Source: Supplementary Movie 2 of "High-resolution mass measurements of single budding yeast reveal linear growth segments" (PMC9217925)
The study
The authors adapt a cell balance ("picobalance") to weigh single living Saccharomyces cerevisiae cells while imaging them. A cell is stuck to the free end of a tiny concanavalin A-coated cantilever. A weak blue laser makes the cantilever oscillate, an infrared laser reads its movement, and the shift in its resonance frequency gives the total cell mass.

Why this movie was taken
It follows the shape and mass of one haploid yeast cell together, in the continuous (high-resolution) mode, in glucose minimal medium at 30 °C. Left: differential interference contrast (DIC) images of the cantilever end with the attached cell; no fluorescence is shown. Right: total mass (pg) against time (min), drawn as the movie runs; black is raw data taken every 10 ms, red is a 100 s moving average. The printed clock runs from 0 to 170 min, with about 5 min between frames. Scale bar 10 µm.

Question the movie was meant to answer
How do the mass and the morphology of a single yeast cell on the cantilever change over time?

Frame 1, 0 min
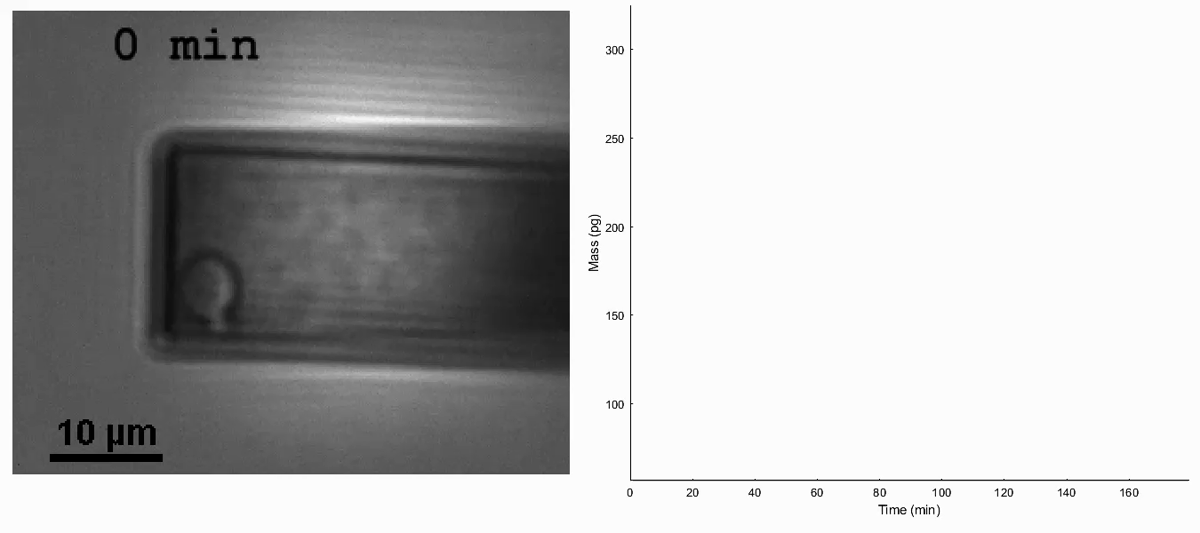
A single haploid budding yeast sits at the free end of the cantilever, held because concanavalin A binds the mannose-rich glycoproteins of its cell wall. In glucose medium such a cell takes up sugar, ammonium and other nutrients, and turns them into protein, wall polysaccharide, lipid and stored carbohydrate, while water follows osmotically and turgor stretches the wall. From other work, passage through Start in late G1 commits the cell to division. Cdc42 then polarises actin cables and secretion to one cortical site, so most surface growth goes into a bud, which receives a nucleus at mitosis and is cut off by cytokinesis and septation. The cantilever's resonance weighs everything attached, mother plus bud, so the experiment asks whether mass is gained smoothly or changes pace as the cell moves through these stages.

At the start the cell is one rounded body about 5 µm across, a usual size for a haploid mother. Its outline is interrupted by a small extension toward the nearby long edge of the cantilever. This is probably a young bud, which would place the cell just past Start, but cantilever edge contrast could mimic it, so later growth there must decide. No mass has been plotted yet, so its growth rate is still unknown.

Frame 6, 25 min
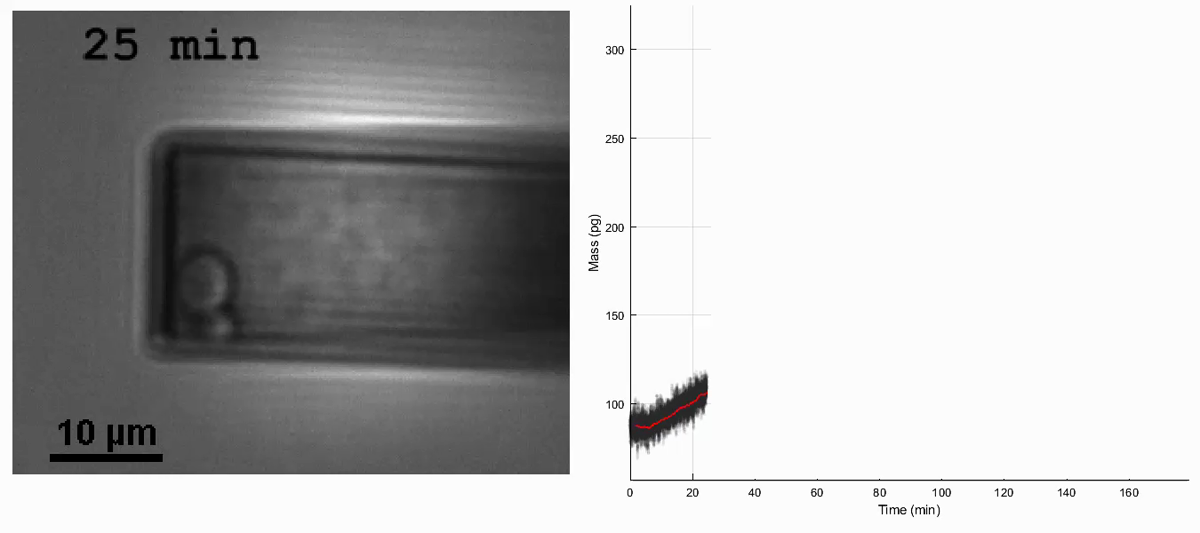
The cell is now in budded growth, sending new wall and membrane into a daughter. The small extension has become a distinct rounded body about 2 µm across, joined to the mother at a narrow neck, which confirms the earlier suspicion of a young bud. The mother's outline barely changes, as expected if actin cables carry secretory vesicles mainly to the bud cortex.

Total mass stays near 87 pg for about 6 min, then climbs almost steadily to about 106 pg, roughly 1 pg per min. The bud was already present during the flat stretch, so its appearance did not itself start the gain; the pause could be a real lull or the cell or sensor settling. A 2 µm bud would weigh only about 5 pg, so the mother probably gained mass too: 10 pg more would widen her by only about 4%, too little to see here. Biosynthesis and water uptake thus probably continue throughout the cell even while surface growth is focused on the bud.

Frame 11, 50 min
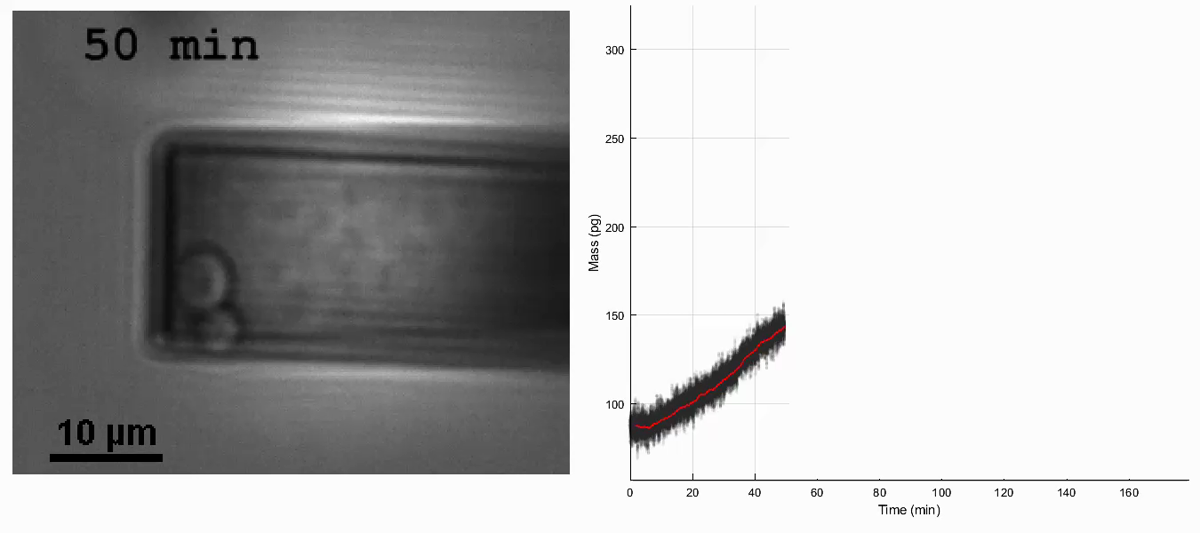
The daughter is now taking a large share of the growth. Between 25 and 50 min the bud enlarges from about 2 µm to roughly 3.5 µm across, while the mother's outline changes little. The bud stays round, which fits secretion spread over its whole surface; in other work, Clb-Cdk1 drives this switch from tip to isotropic growth. A clear neck remains, so the pair is probably in S/G2 or approaching mitosis, though DIC shows no nucleus or spindle.

Total mass rises from about 106 to 143 pg, but not evenly: roughly 1.2 pg per min at first, nearly 2 between about 35 and 42 min, then about 1.3. No obvious change in shape marks either shift, so they could reflect changing biosynthesis or water uptake, or sensor drift. A bud this size would have added about 20 pg, leaving the rest probably to the mother, although small errors in diameter make that split uncertain.

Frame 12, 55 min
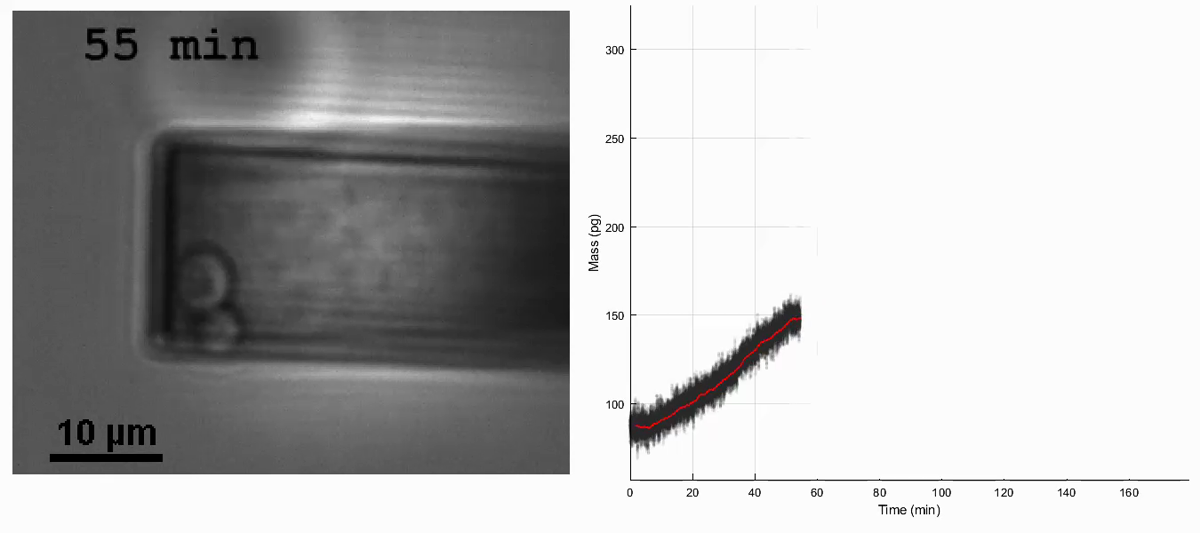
The cell keeps gaining mass at first, then its net gain nearly stalls. Total mass rises from about 143 to 148 pg by roughly 52-53 min and stays there to the end of the interval. This flat stretch lasts only about 2 min, little longer than the 100 s averaging window, so it may be measurement fluctuation rather than the start of a slower phase.

If real, the stall means that uptake of nutrients and water briefly only balances losses such as CO2, ethanol and water. In other work, bud expansion slows late in mitosis, so a cell-cycle cause is possible, but no nucleus or septum is visible to place this cell there. Mother and bud keep nearly the same outlines and the neck persists. A 5 pg gain, even if all in the bud, would widen it by only a few tenths of a micrometre, so the unchanged shape cannot show whether surface growth stopped too.

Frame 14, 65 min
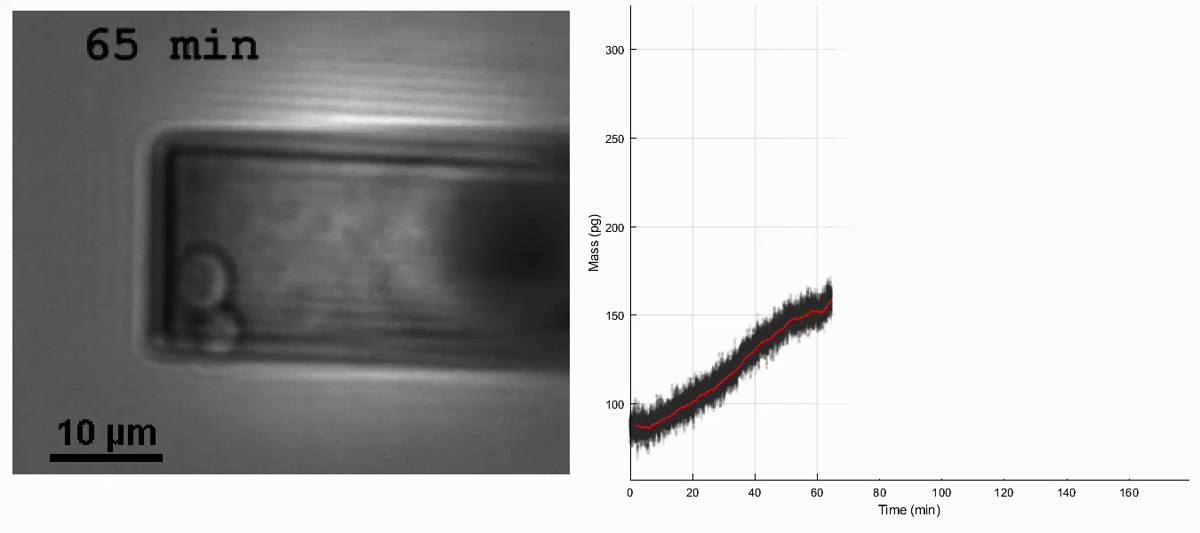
The mother-bud pair reads a slow mass gain that then picks up again. Total mass creeps from about 148 pg to 152 pg by 60 min, stays nearly level until about 62 min, then climbs to roughly 158 pg by 65 min. Counted from 52-53 min, the slow phase lasts nearly 10 min at about 0.4 pg per min, far longer than the averaging window, so the earlier stall is unlikely to be a random fluctuation. A large out-of-focus body drifts in and across the cantilever during these same minutes, however, so a disturbed reading cannot be excluded.

If the slowing is real, the cell reduced its net uptake of water and nutrients for a while without stopping growth. The bud's free edge has scarcely advanced since 50 min, so she has nearly stopped enlarging. In other work the bud's growth rate peaks midway through the budded period and falls as cytokinesis approaches (PMC10371227), which would fit a pair late in mitosis. The neck looks unchanged, so DIC cannot confirm that stage or show separation. The final rise of about 2 pg per min lasts only 2-3 min, too briefly to establish a new growth phase.

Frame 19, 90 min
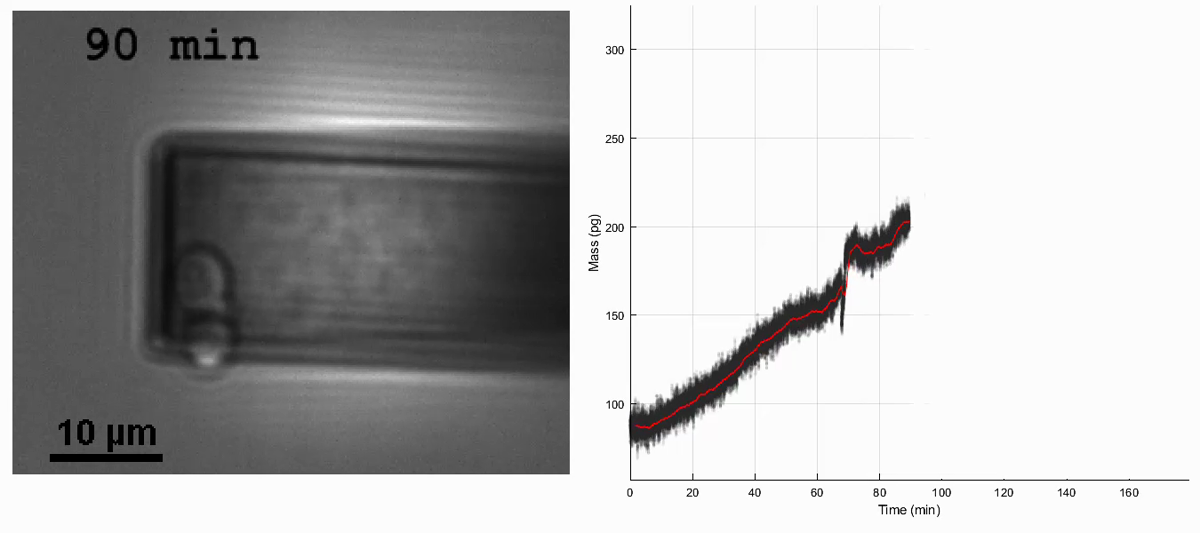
The daughter probably separates from its mother between 65 and 70 min. It shifts by 1-2 µm toward and over the cantilever edge, opening the old neck, while the mother stays put. In other work, daughter-specific Ace2 activates chitinase and glucanases that digest the septum, and turgor snaps the cells apart. This fits the abrupt shift, although DIC shows no septum and the cells may still be partly joined.

Total mass reaches about 165 pg, dips briefly to near 140, then jumps to roughly 185-190 by 70-72 min. Such a step is too fast for biosynthesis; the daughter's new position or attachment probably changed how strongly it loads the cantilever. Mass then stays near 185-190 pg until about 83 min before climbing to about 203 pg.

By 85-90 min the mother's outline lengthens toward the daughter, possibly a new bud. Axial budding beside the last division site is usual in haploids, but tilt or overlap could mimic it.

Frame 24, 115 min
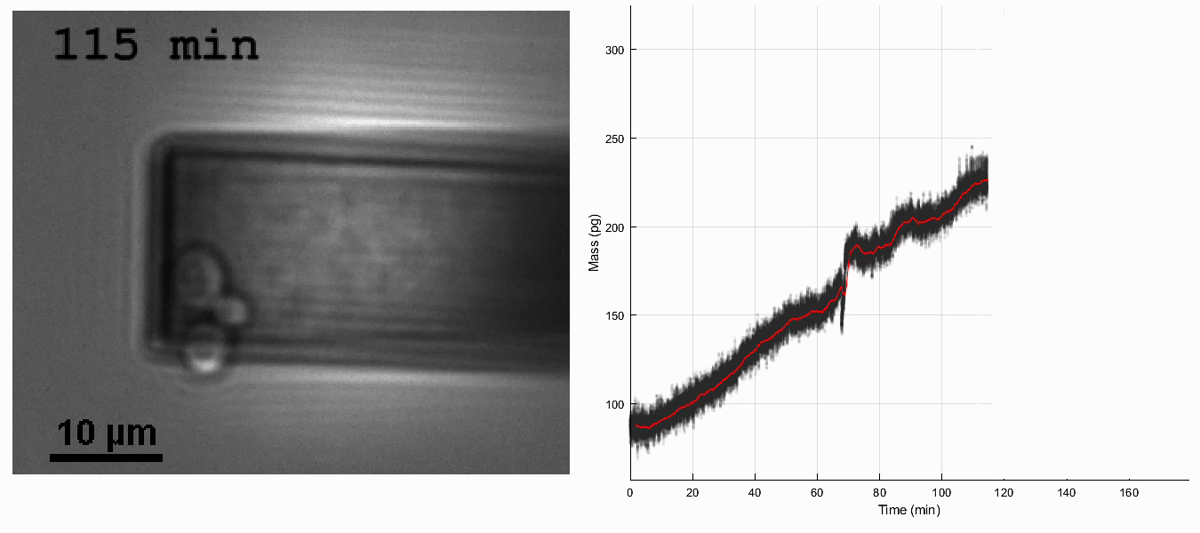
The mother has begun a second budding cycle. A small body emerges from her flank beside the first daughter, is distinct by 95-100 min and reaches roughly 2-2.5 µm by 115 min, which supports the earlier suspicion of a new bud. It is continuous with the mother's outline and stays separated from the first daughter by a dark gap, so the mother is its most likely source. It appears almost exactly where the first neck was before the daughter shifted away, as expected for axial budding. In other work the haploid axial landmark contains Bud3, Bud4, Axl1 and Axl2 and directs Cdc42 to a site next to the last division (PMC10617600).

Total mass stays near 203 pg from 90 to about 100 min while the bud emerges, then rises to about 226 pg, at nearly 2 pg per min before easing in the last few minutes. As in the first cycle, visible bud growth and net mass gain are not tightly locked. A bud this size weighs only about 5-9 pg, so mother and daughter probably took up much of the gain. The raw signal becomes more scattered after about 107 min, so short changes there deserve caution.

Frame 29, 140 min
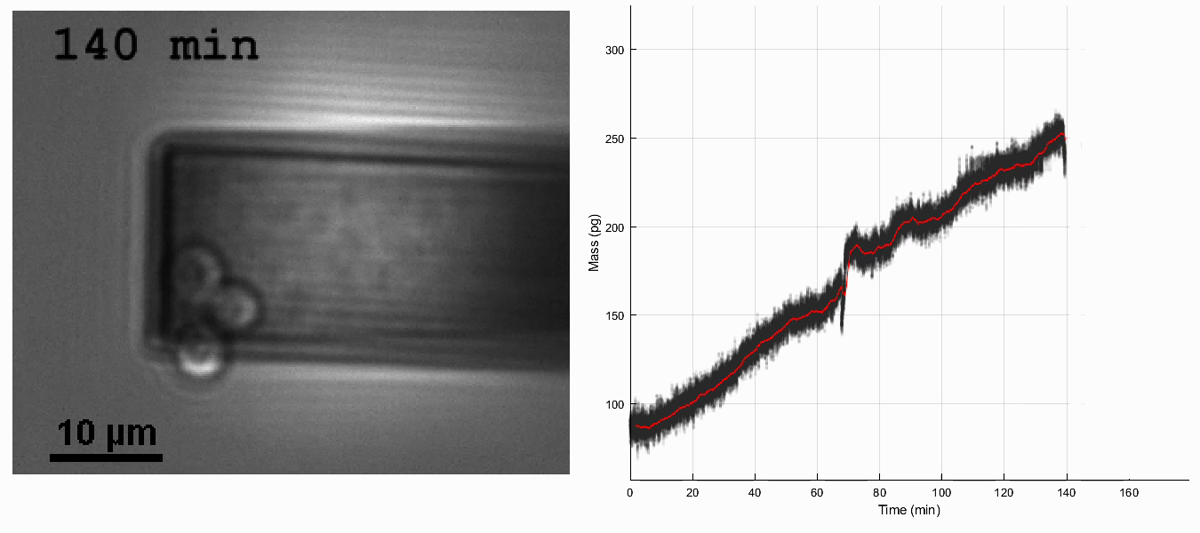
The mother is now putting much of the growth into her second bud, as in the first cycle. The bud enlarges steadily and stays round, from about 2-2.5 to 3-3.5 µm, which alone would add roughly 15-20 pg. Total mass rises from about 226 to 252 pg, so the bud could account for more than half of it, though diameter errors make the split uncertain. The neck to the mother remains open. The first daughter shows no visible bud some 70 min after her probable separation, which fits the longer G1 known for small newborn cells.

Mass gain slows to about 0.4 pg per min from 120 to 129 min, then rises to nearly 2 until about 138 min. The first cycle had a slow-then-fast sequence too, but then the bud had almost stopped enlarging; here the bud keeps growing through the slow stretch, so the two slowdowns need not mark the same stage.

About half a minute before the end, the raw signal drops abruptly to about 230 pg, too fast for metabolic loss. Between 135 and 140 min the first daughter shifts or rolls by about half a micrometre, further over the cantilever edge, while mother and second bud barely move. As at the first separation, a change in how she sits on the cantilever probably explains the drop.

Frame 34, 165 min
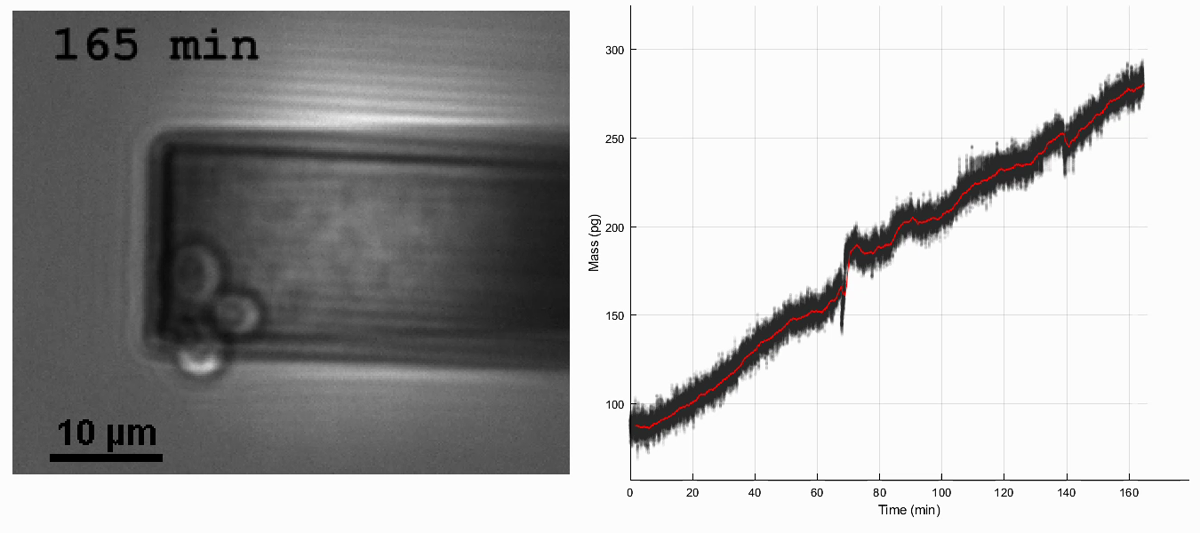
The second daughter probably separates from the mother between 150 and 155 min. Until 150 min she enlarges slightly, to about 3.5 µm, and her interior is continuous with the mother's through the neck. Then she pivots by about 0.4 µm, a dark line closes off the neck and both cells take on complete outlines that persist. The first neck darkened in the same way when that daughter shifted, about 85 min earlier. Septum digestion would explain it, but DIC shows no septum and cytokinesis itself could be earlier. After 155 min the second daughter no longer visibly widens.

The abrupt drop near 140 min recovers within minutes: the averaged mass dips from about 252 to 245 pg and is back by about 145 min, while the first daughter keeps her new position. That is what a brief disturbance of attachment would give, not loss of a cell. Total mass then climbs at about 1.6 pg per min to 277 pg at 160 min, with no step at the second separation, probably because this daughter stays on the cantilever surface. After a pause of about 2 min it reaches roughly 281 pg.

The first daughter still shows no clear bud about 95 min after her probable separation. In haploids her first bud would form beside her own division site (PMC5697893), perhaps in the dark region near the cantilever edge, so a small one could be hidden.

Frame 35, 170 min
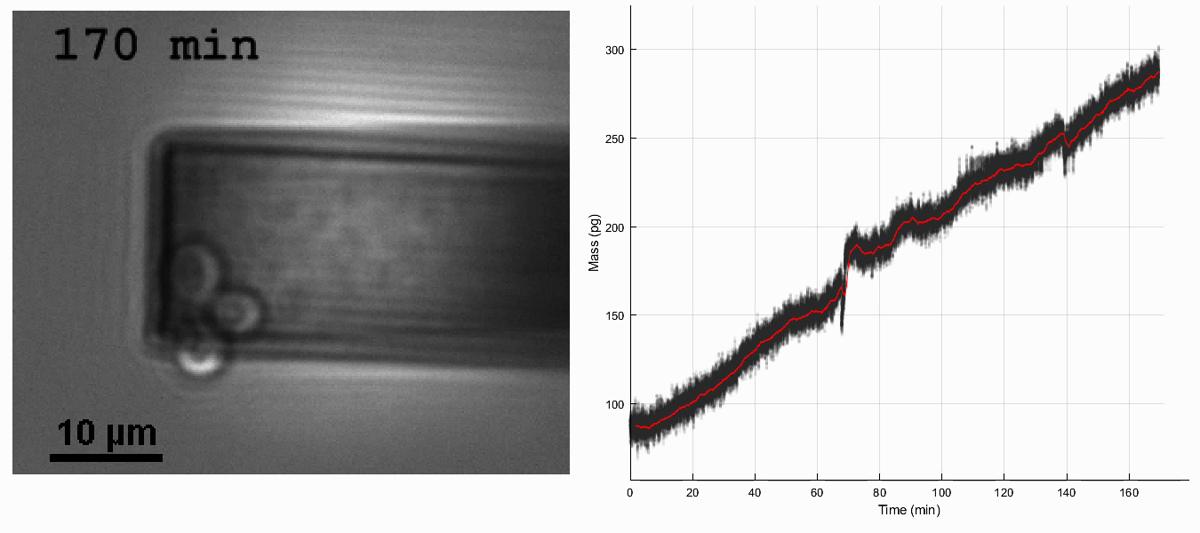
The mother and both daughters are still gaining mass together. Total mass rises from about 281 to 287 pg, roughly 1.2 pg per min, while all three outlines stay nearly the same. A 6 pg gain shared among them would widen each by too little to see here. The second daughter stays beside the mother with the dark line still between them, as expected after separation. The mother shows no new bud yet, only 15-20 min later; her last rebudding took about as long. The first daughter shows no obvious bud about 100 min after she probably separated. She may still be in G1, but the cantilever edge and her changed position could hide a small bud.

Over 170 min the reading has more than tripled from 87 pg, though the abrupt step near 70 min probably includes a change in loading. Growth thus continues through two probable divisions, with fast and slow phases. Their link to particular cell-cycle stages remains a guess without a nuclear or septum marker.

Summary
The yeast cell turns glucose and ammonium into protein, wall and lipid while water follows osmotically. From other work, Cdc42-polarised secretion sends most surface growth into a bud. At 0 min the mother, about 5 µm across, already carries a small bud and soon reads near 87 pg. By 50 min the bud is about 3-3.5 µm across and total mass is 145 pg. Net gain slows from about 52 to 62 min, then resumes. The daughter probably separates at 65-70 min, when she shifts away from the mother and the reading dips and then jumps to 185-190 pg, probably because her loading of the cantilever changes. The mother starts a second bud at 85-95 min at the old neck position; it is about 3-3.5 µm by 140 min. Mass pauses at about 90-100 min and slows at 120-129 min. It dips near 140 min, when the first daughter shifts again, and recovers. The second daughter probably separates at 150-155 min, pivoting as a dark line closes the neck, with no mass step. By 170 min three cells read about 287 pg, and the first daughter shows no clear bud.

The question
The movie answers this partly. Mass rises through two budding cycles and probable divisions, but in faster and slower phases rather than at one rate, as the 50, 90, 140 and 170 min frames show. Shape changes mainly by bud enlargement, with the mother changing little, and changes in pace do not line up consistently with visible shape events. The step at 65-70 min is too fast for growth and the dip near 140 min coincides with a cell shifting, so the overall tripling is not purely biosynthesis. The second separation leaves no step, so division itself need not disturb the reading. The reading is also the sum of all attached cells, so one cell's growth law, or a link to cell-cycle stage, cannot be read from one cell without nuclear or septum markers.

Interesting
1. Net gain slows in both cycles during budded growth (52-62 and 120-129 min), then speeds up. The first bud had nearly stopped enlarging, whereas the second kept growing, so the stages may differ, and a drifting body crossed the cantilever during the first slowdown. A differently marked cell in the same paper's Movie 1 also slows late in its budded period. Other work infers two peaks of biomass production per cycle (PMC9970877). Confidence in a shared cell-cycle cause is low. Test: weigh many cells carrying spindle and septin markers, with a dead cell as drift control.

2. Mother and first daughter differ in timing: the mother rebuds about 20 min after separation, while the daughter shows no clear bud after about 100 min. This fits a size-dependent daughter G1; in glucose the Ace2/Ash1 programme delays daughters of equal size by only about 8 min (PMC2756959), so small size would probably matter more. Confidence is low to moderate, since the cantilever edge could hide a bud. Test: track Whi5 exit from the nucleus in wild-type and ace2Δ pairs.

3. Mass seems to outgrow visible volume: spheres of the final diameters would weigh roughly 110-170 pg, depending on where the outline is drawn, against 287 pg read. Altered loading or hidden cell depth is likelier than a large density rise; in other cantilevers the response depends strongly on cell position (PMC5697875). Confidence in a biological cause is low. Test: image volume in 3D and measure buoyant density, calibrating with beads at each cell position.

